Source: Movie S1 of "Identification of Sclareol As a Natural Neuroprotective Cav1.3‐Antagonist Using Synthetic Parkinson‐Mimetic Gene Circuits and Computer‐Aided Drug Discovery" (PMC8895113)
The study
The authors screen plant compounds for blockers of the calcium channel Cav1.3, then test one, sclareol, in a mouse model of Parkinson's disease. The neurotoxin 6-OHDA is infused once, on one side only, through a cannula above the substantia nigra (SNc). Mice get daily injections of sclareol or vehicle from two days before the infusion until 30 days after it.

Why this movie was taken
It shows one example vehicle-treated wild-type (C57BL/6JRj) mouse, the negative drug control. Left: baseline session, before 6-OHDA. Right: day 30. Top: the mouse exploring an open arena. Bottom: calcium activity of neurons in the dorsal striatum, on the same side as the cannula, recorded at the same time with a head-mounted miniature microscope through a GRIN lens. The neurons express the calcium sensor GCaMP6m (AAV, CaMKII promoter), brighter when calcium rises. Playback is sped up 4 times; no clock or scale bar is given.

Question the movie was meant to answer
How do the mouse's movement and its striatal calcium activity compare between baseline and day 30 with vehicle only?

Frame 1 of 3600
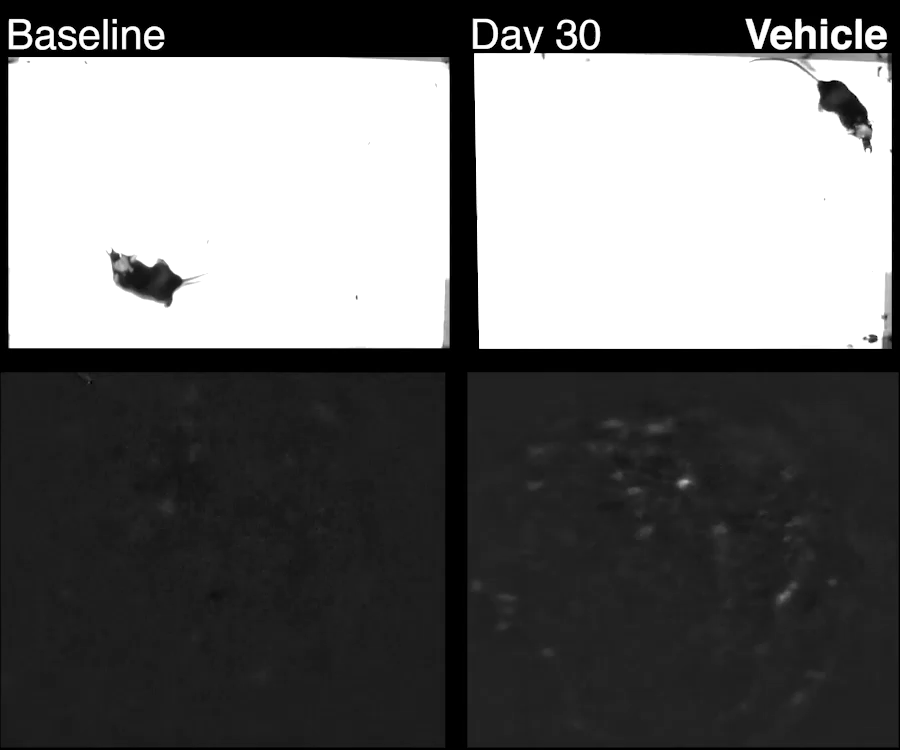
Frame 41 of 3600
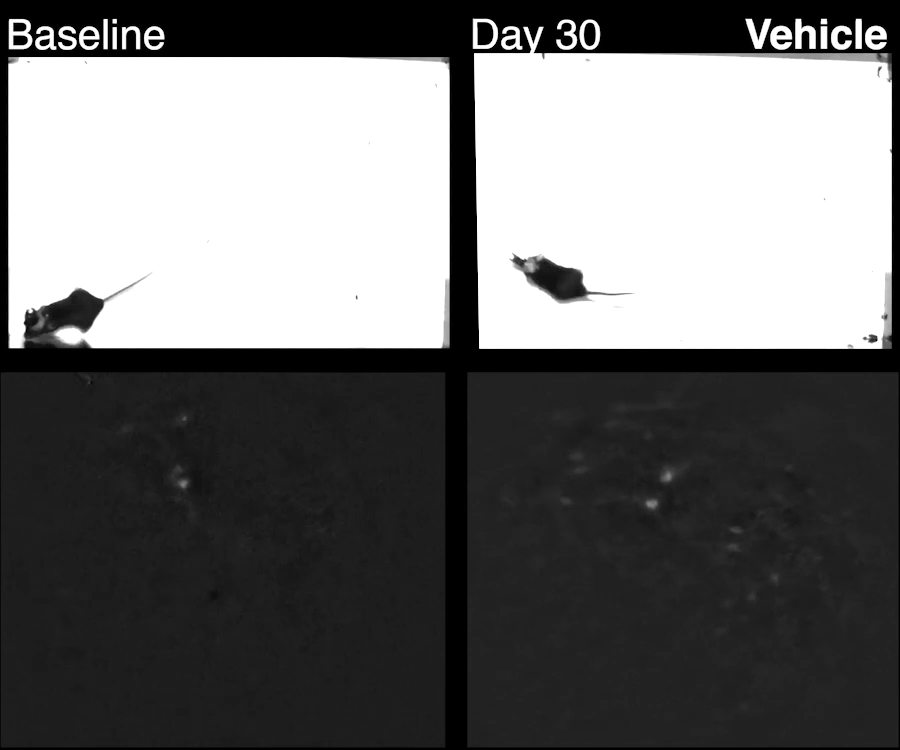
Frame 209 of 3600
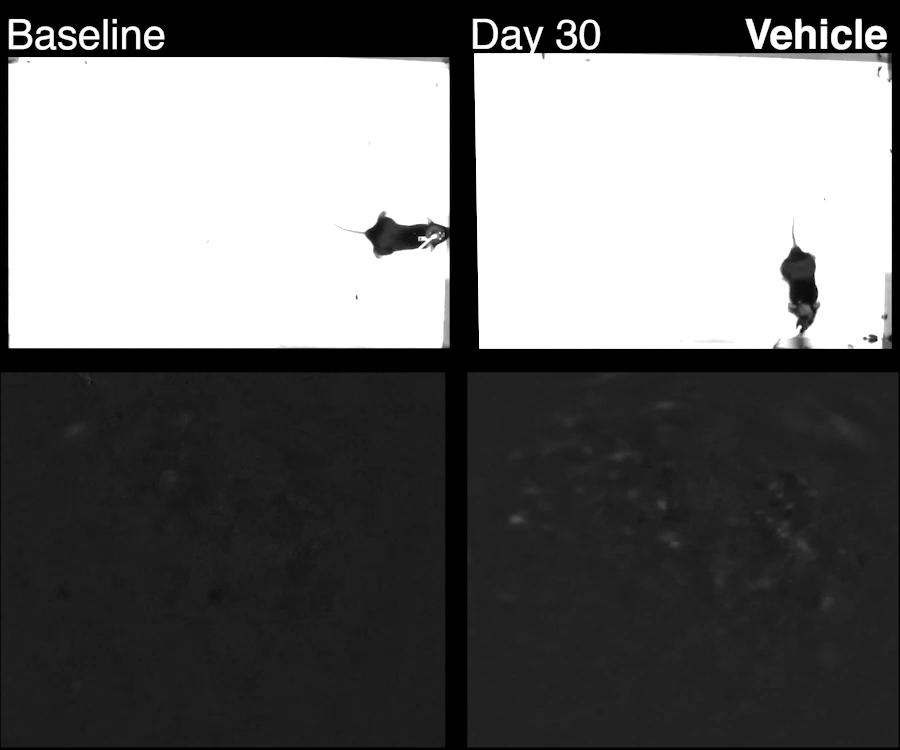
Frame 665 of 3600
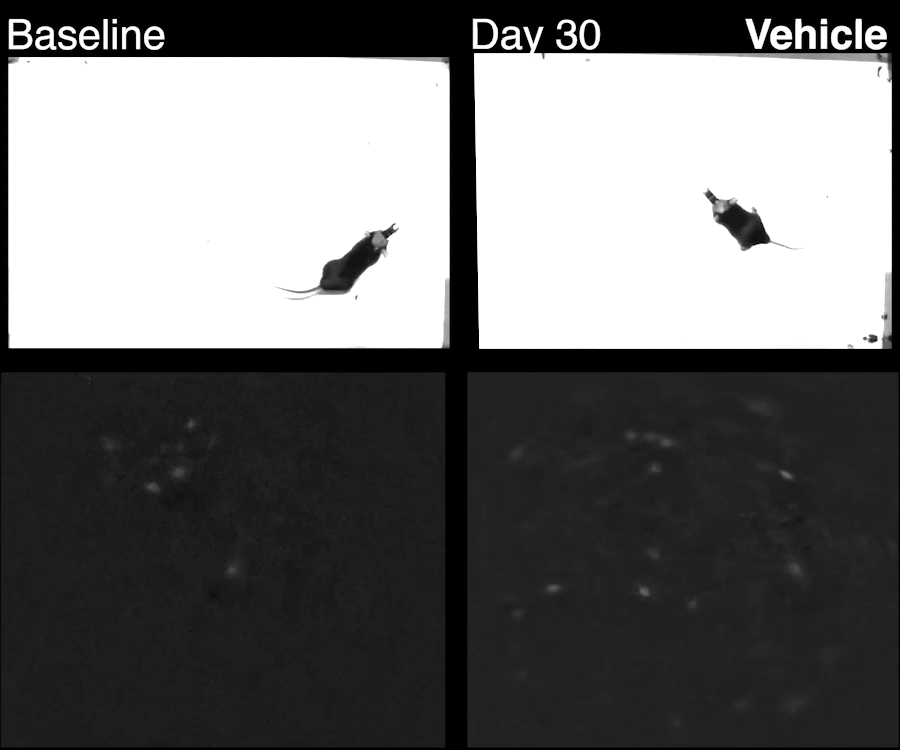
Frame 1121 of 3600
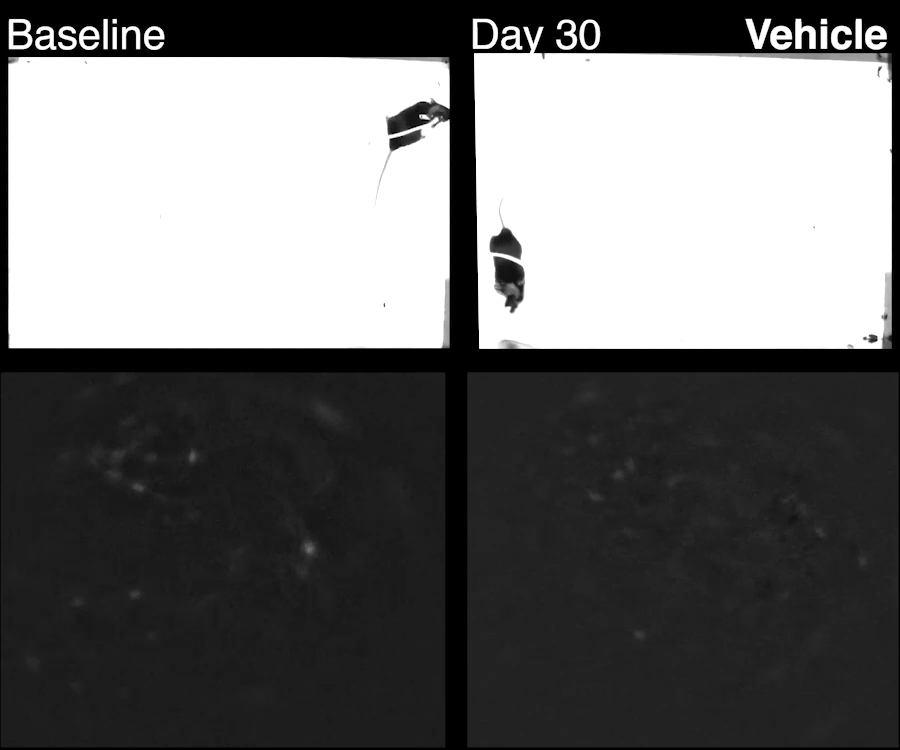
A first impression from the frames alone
The vehicle-treated mouse runs more, not less, a month after one-sided 6-OHDA, and keeps the turning preference it had before. Tracking in the notes gives at least twice the baseline distance and fewer than half the pauses. Clockwise laps scale with distance, so the bias per distance is unchanged. From other work, 6-OHDA usually shortens the distance mice travel. The extra running with a preserved bias is therefore unexplained by the expected phenotype. It might reflect a partial lesion, compensation by surviving dopamine neurons, familiarity with arena and microscope, or individual temperament. With one animal and no histology, no cause can be chosen.

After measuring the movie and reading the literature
Lesioned vehicle mouse runs twice as far
A month after a one-sided toxin infusion, the one vehicle-treated mouse on film ran at least twice as far as before and still favoured clockwise circling, which it already did at baseline; the paper reports the extra running, but not the earlier bias.

The cause of the extra running cannot be tested here: there is one vehicle mouse on film, no sham-infused animal, and no histology tied to it. What follows is about that one mouse.

A mouse that has lost dopamine on one side would be expected to move less and circle towards the damaged side. This one does neither. It covers at least 53 m before 6-OHDA and at least 112 m on day 30, a ratio of 2.2 (1.95-2.49), in 6 of 6 sixths of the movie, while pause bouts fall from 56 to 20. Only one frame in six was available and the faster session loses more path between samples, so the ratio is probably a floor. The sclareol mouse, tracked identically, goes from 21.5 to 12.5 m. One weakness stays: calcium activity follows speed in three panels but not in the day-30 vehicle panel, so that video's clock is not independently confirmed. The paper's own denser day-30 track supports it.

The turning half holds less tightly. The mouse already circled clockwise at baseline, in 5 of 6 sixths and 21 of 29 short blocks, against 6 of 6 and 26 of 29 on day 30. Clockwise winding is 76% and 78%. Direction faced along walls, which needs no step reconstruction, is 71% and 77.5%. Laps per metre have a ratio of 1.14 with a wide interval, 0.74-1.99, and slow steps or heading turns alone point to a lower day-30 bias. 'Unchanged' should read 'no change detected'.

The stated puzzle is met directly in the source paper. Its vehicle group reaches about 148% of baseline distance, and its Discussion calls this counter-intuitive and assigns it to one-sided infusion. The lesion was partial on average, 54% tyrosine-hydroxylase signal. That account is not proven: the opened work on unilateral 6-OHDA finds less distance or ipsilateral turning, though hyperactivity is known after MPTP, and familiarity cannot be removed.

What the movie adds is small. The implants are on the left, so clockwise is contraversive if the view is not mirrored (inference). The paper cites this movie for lesion-caused contraversive rotations, yet this animal leaned that way before the toxin, and its laps rise about as its distance does. The figures do not normalise rotation by distance. Group rotation rises more than group distance, and tracks dopamine loss (Fig 4H), so a lesion effect on turning is not refuted. The result is real, mostly reported, and otherwise a caution about one example.

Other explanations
1. Familiarity with arena, microscope and handling (about 0.2). For: eight post-infusion sessions by day 30 (Fig 4A), no sham group plotted. Against: sclareol mice had the same sessions without a rise, though the drug itself could lower activity, so they are no sham control.
2. Individual temperament or a quiet baseline day (about 0.15). For: vehicle baseline (53 m) was already 2.5 times the sclareol baseline (21.5 m). Against: the vehicle group mean rises as well.
3. Display artefact, such as day-30 arena video played faster (about 0.1). For: calcium-speed coupling, the only direct link between the two clocks, is absent in that panel. Against: alike calcium decay per frame; the paper's own ANY-maze trace is much denser on day 30 (Fig 5A); 4x stated for all.
4. Lesion-generated contraversive rotation, as the authors say. Against as a sole account in this mouse: 0.76 clockwise before infusion. For some strengthening: point estimates rise in wall-facing share (71% to 77.5%) and blocks (21 to 26 of 29), with overlapping intervals; group rotation rises more than group distance.

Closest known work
Nearest: PMC8895113 (source, opened). Same experiment and the same increased distance, mobility and velocity in the vehicle group. Left as new: only that this example's clockwise preference existed at baseline and did not detectably change per metre.
PMC3667805 (opened): MPTP C57BL/6 mice move more, faster and longer despite severe dopaminergic damage; it cites 6-OHDA hyperactivity through the A11 group. Same: hyperactivity after a dopaminergic toxin. Differs: systemic toxin, no turning reported in the passages read.
PMC12585177 (opened): partial unilateral 6-OHDA mice, baseline sessions and repeated 10-min open fields; track length falls then recovers, turning goes over 90% ipsilateral then recovers. Same design, opposite direction.
PMC4183109 (opened): unilateral 6-OHDA rats at 66-72% of presurgery distance, ipsilateral turning. Opposite.
PMC6554374 (opened): unilateral 6-OHDA mice turn ipsilaterally, declining with repeated tests. Opposite side.
Seen in searches only, not opened: PMC13612329, PMC9730519, PMC12866494. Two searches for pre-lesion turning preference returned nothing evidently matching; absence is not established.

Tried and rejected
Two early trackers discarded: a check lost 19 and 32 frames and cut the arena top; a check sliced frames in place of rows. In-between frames to unalias laps are unavailable (a check returned frame 205 for 206-208). Measurements less favourable to a preserved bias: unaliased steps under 150 px give 0.42 and 0.23 net laps/m and clockwise share 0.69 and 0.63 (only 217 of 599 day-30 steps, the slow ones); heading turns per metre 0.82 and 0.62, ratio 0.82 (0.54-1.35). In the other direction, wall-facing and block counts rise slightly. Together these do not fix the sign of any change. Calcium-speed coupling as a clock failed in the day-30 vehicle panel; not reported as biology because speed there is severely undersampled.

